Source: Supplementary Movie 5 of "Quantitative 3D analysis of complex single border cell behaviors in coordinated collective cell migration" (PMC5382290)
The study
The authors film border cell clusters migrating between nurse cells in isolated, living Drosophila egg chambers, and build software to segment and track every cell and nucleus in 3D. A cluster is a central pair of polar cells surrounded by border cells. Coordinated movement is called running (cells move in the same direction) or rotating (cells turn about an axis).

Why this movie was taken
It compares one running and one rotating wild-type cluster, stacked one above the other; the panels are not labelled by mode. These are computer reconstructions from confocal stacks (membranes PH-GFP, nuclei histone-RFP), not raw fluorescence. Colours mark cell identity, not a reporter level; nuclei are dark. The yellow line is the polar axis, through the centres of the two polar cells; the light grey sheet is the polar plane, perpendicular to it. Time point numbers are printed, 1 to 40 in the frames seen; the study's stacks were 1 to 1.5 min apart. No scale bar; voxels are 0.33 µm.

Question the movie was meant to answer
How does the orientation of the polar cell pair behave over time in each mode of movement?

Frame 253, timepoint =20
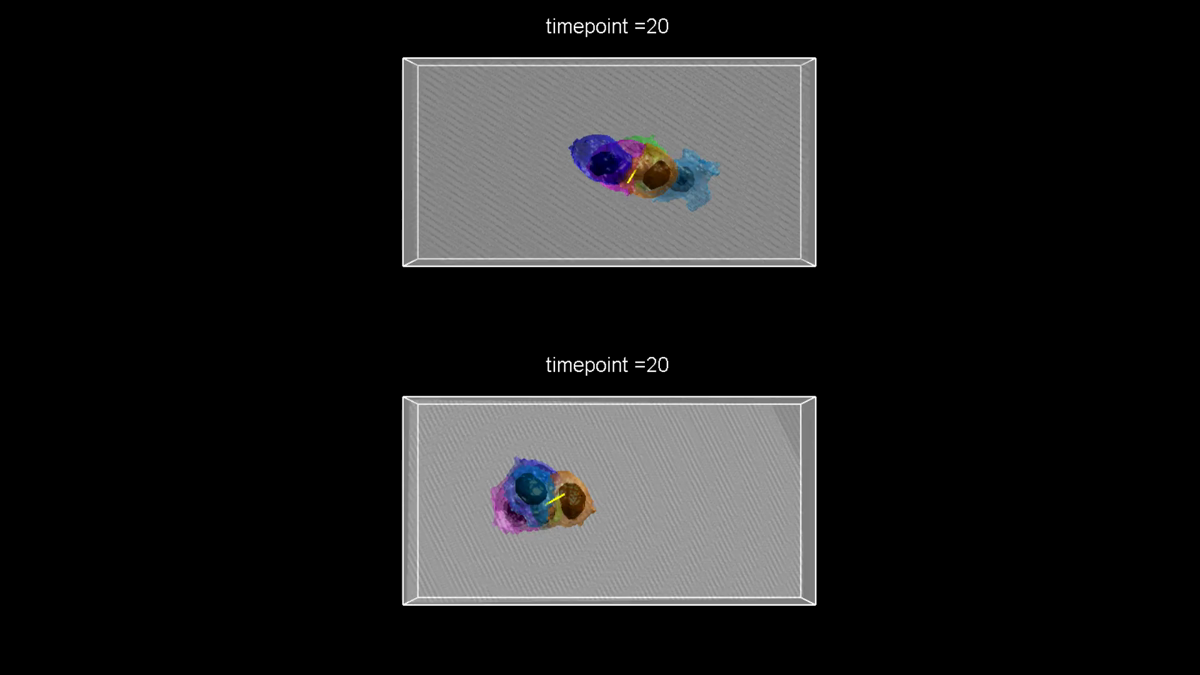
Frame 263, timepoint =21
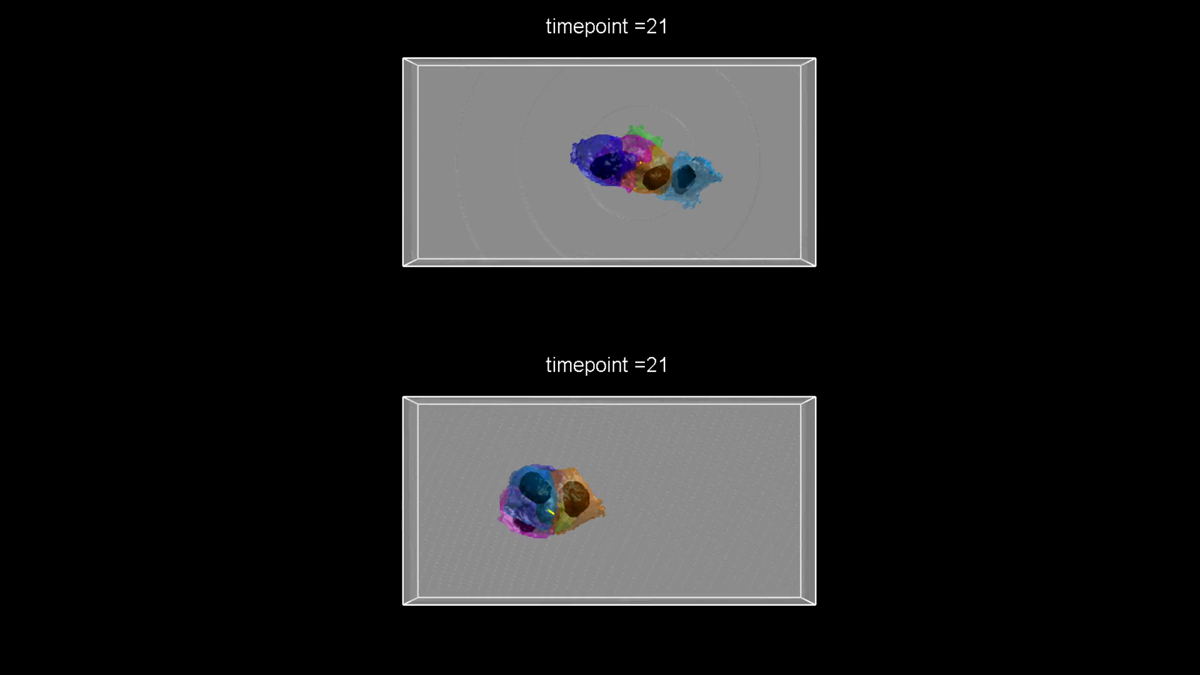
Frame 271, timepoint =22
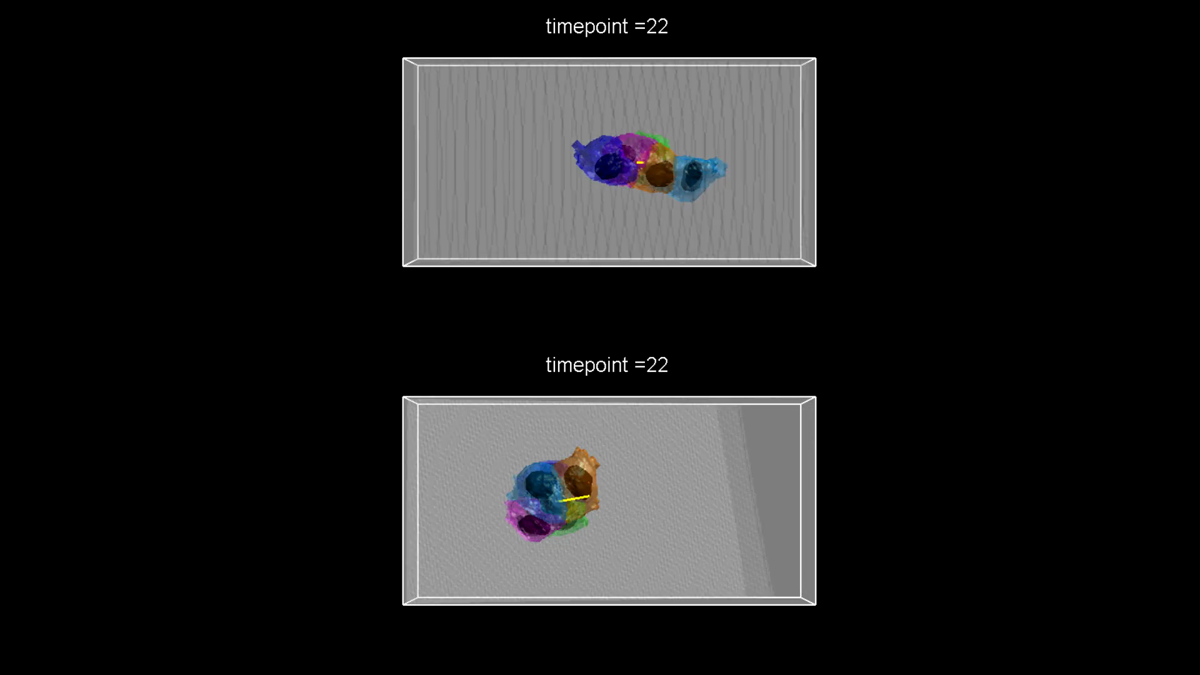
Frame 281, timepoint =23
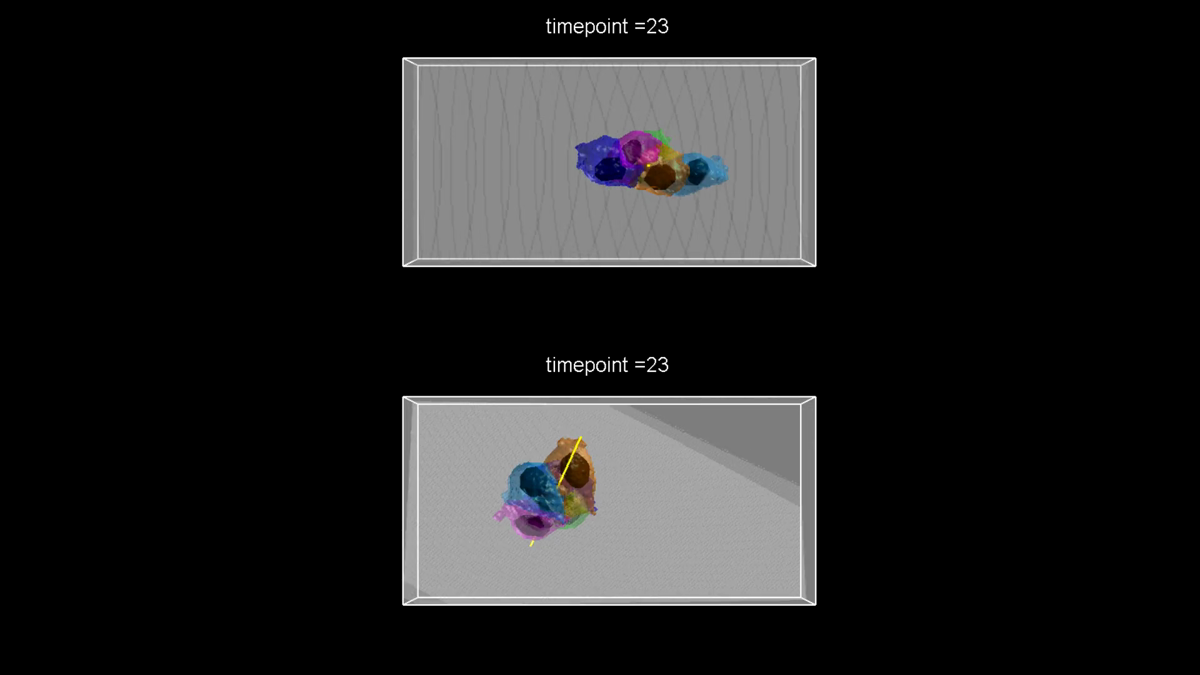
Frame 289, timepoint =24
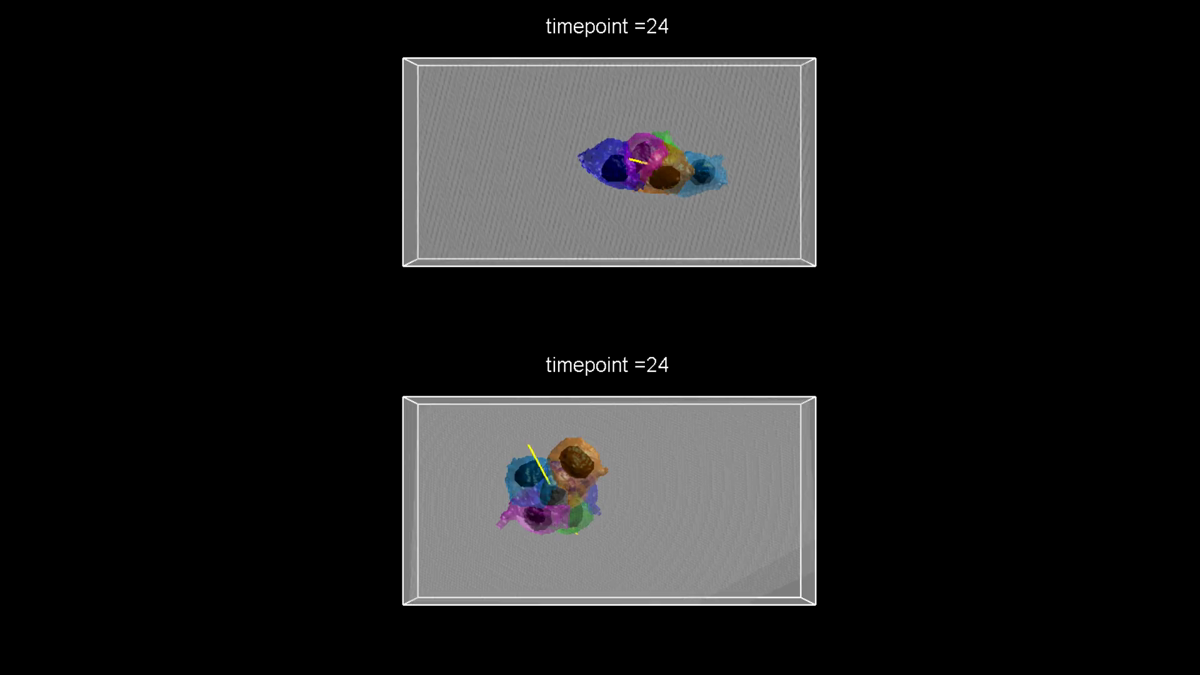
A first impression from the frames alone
The rotating cluster outpaces the running cluster in the second half. Seen: after timepoint 20 the lower cluster's centre advances roughly twice as far along its box as the upper cluster's centre, although before then the upper cluster did nearly all the travelling. The upper cluster also slows over the movie, with a near stop at its front at 38-40. Background and common usage suggest that running means efficient advance. Inference: mode of turning and speed may be separate properties, and rotation may even accompany a fast phase at some positions on the path.

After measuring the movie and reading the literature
A spinning cluster later starts to run
The cell cluster shown as the example of spinning stays in place for about half an hour and then moves forward at an ordinary speed as its cells' movements become more aligned, so its late lead over the running cluster mostly reflects a change of behaviour, set against a slowing partner and magnified by a longer time step.

Border cells travel as a cluster between nurse cells, sometimes running straight and sometimes tumbling. This movie compares one cluster of each kind, and the first reader noticed that the tumbling one overtakes in the second half.

The weakest points first. There is one cluster per mode here. Surrounding tissue is not drawn, so residual drift and position along the path cannot be tested. Polar axis turning, the paper's own sign of rotation, does not fall to the running level: about 18 degrees per time point at the end, close to the paper's rotating average.

The observation itself stands. After time point 20 the lower cluster advances 75.5 voxels and the upper 35.2; before it, 13.6 and 60.1. But the panels run on different clocks. All 12 printed times I could match in Figs 3f, 3g and 6c fit 1.4 min per step for running and 1.935 min for rotating. In real time the twofold lead becomes 1.55-fold, 0.64 against 0.41 micrometres per minute, and stays below the running cluster's early 0.75.

Does the lower cluster advance because it rotates? Probably not. Over three-step windows, rotational order exceeds alignment in 3 of 3 windows before time point 20, 4 of 5 at 20-30, and 2 of 7 afterwards, against 0 of 23 in the running cluster. Alignment relative to rotation rises with forward speed (rho 0.59, overlapping windows). At one-step lag this link disappears (rho 0.08), so it depends on the time scale. A second cluster, in Movie 7, behaves more cleanly: rotational order exceeds alignment in 21 of 28 windows during a long hold, then in 0 of 12 as it advances. That test uses a 2D view only, and a caption seems to call this film running.

So, in 2 of 2 clusters that start with a long spinning hold, advance came with more aligned movement. Long protrusions are seen during the advance here, and the paper links large protrusions to running, but cause was not tested. Between time points 20 and 30 this cluster advances while still rotating; such a rolling state is possible but is absent in Movie 7.

The paper already reports slow advance during rotation, a continuum of modes and one switching film. Its figures show this cluster only to time point 18, before most of its advance. What remains new is modest: the film chosen as the rotating example changes behaviour in its second half, and the side-by-side display uses unequal clocks. The upper cluster's slowing fits published descriptions of late slowing.

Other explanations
1. Unequal time steps alone. Unequal steps are about 95% likely (12 of 12 printed times fit), but they reduce 2.15 only to 1.55 and cannot make the crossover; as sole cause 3%.
2. Different box scale or perspective: identical drawn boxes, same stated 296 x 150 acquisition, 3D correction. 4%.
3. Residual egg chamber drift: corrected per Methods, but no nurse cells are drawn, so not testable here. 8%.
4. Path position: the running cluster slows late, as published accounts describe on average. May explain the upper half of the comparison (about 60%) and is compatible with the best explanation; path position is not testable in the render.
5. Rotation accompanies or aids a fast phase. For: this cluster advances at 20-30 with AM above GP in 4 of 5 windows. Against: speed is higher when AM is lower in 2 of 2 such clusters at lag 3, and Movie 7 barely advances while spinning. About 12%.

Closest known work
Nearest: PMC5382290 (source, opened), which defines GP and AM, reports low forward speed in rotation, a continuum, and one film switching (Fig. 3a). Left as new: that the film used as the rotating example itself shifts and advances in its second half, and that the two panels run on different clocks. PMC4395426 (opened, passages): clusters rotate or rock while progressing, in vivo and in a model; no speed against rotation. PMC13128136 (opened, passages): faster early and slower late on average; nothing on rotation mode in the passages returned. PMC9556596 and PMC8129793: abstracts only, not opened.

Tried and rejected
Wrong view pairing gave spurious axis turning and was rejected by cell reprojection (a check tested too few pairings). First mask dropped pale cells. A check gave no output. Axis turning as a predictor of speed: rho -0.35 overlapping, -0.45 with 9 separate windows, weak; in the running cluster 0.14 and 0.00. GP minus AM against speed in the running cluster: rho 0.25, 0.47, 0.04 at lags 1, 2, 3, so inconsistent there. Movie 8 in 2D gave rho 0.71 and more aligned movement once it sped up. My earlier wording that Movie 8 moves throughout was too strong: it moves under 1 voxel in its first 3 steps.

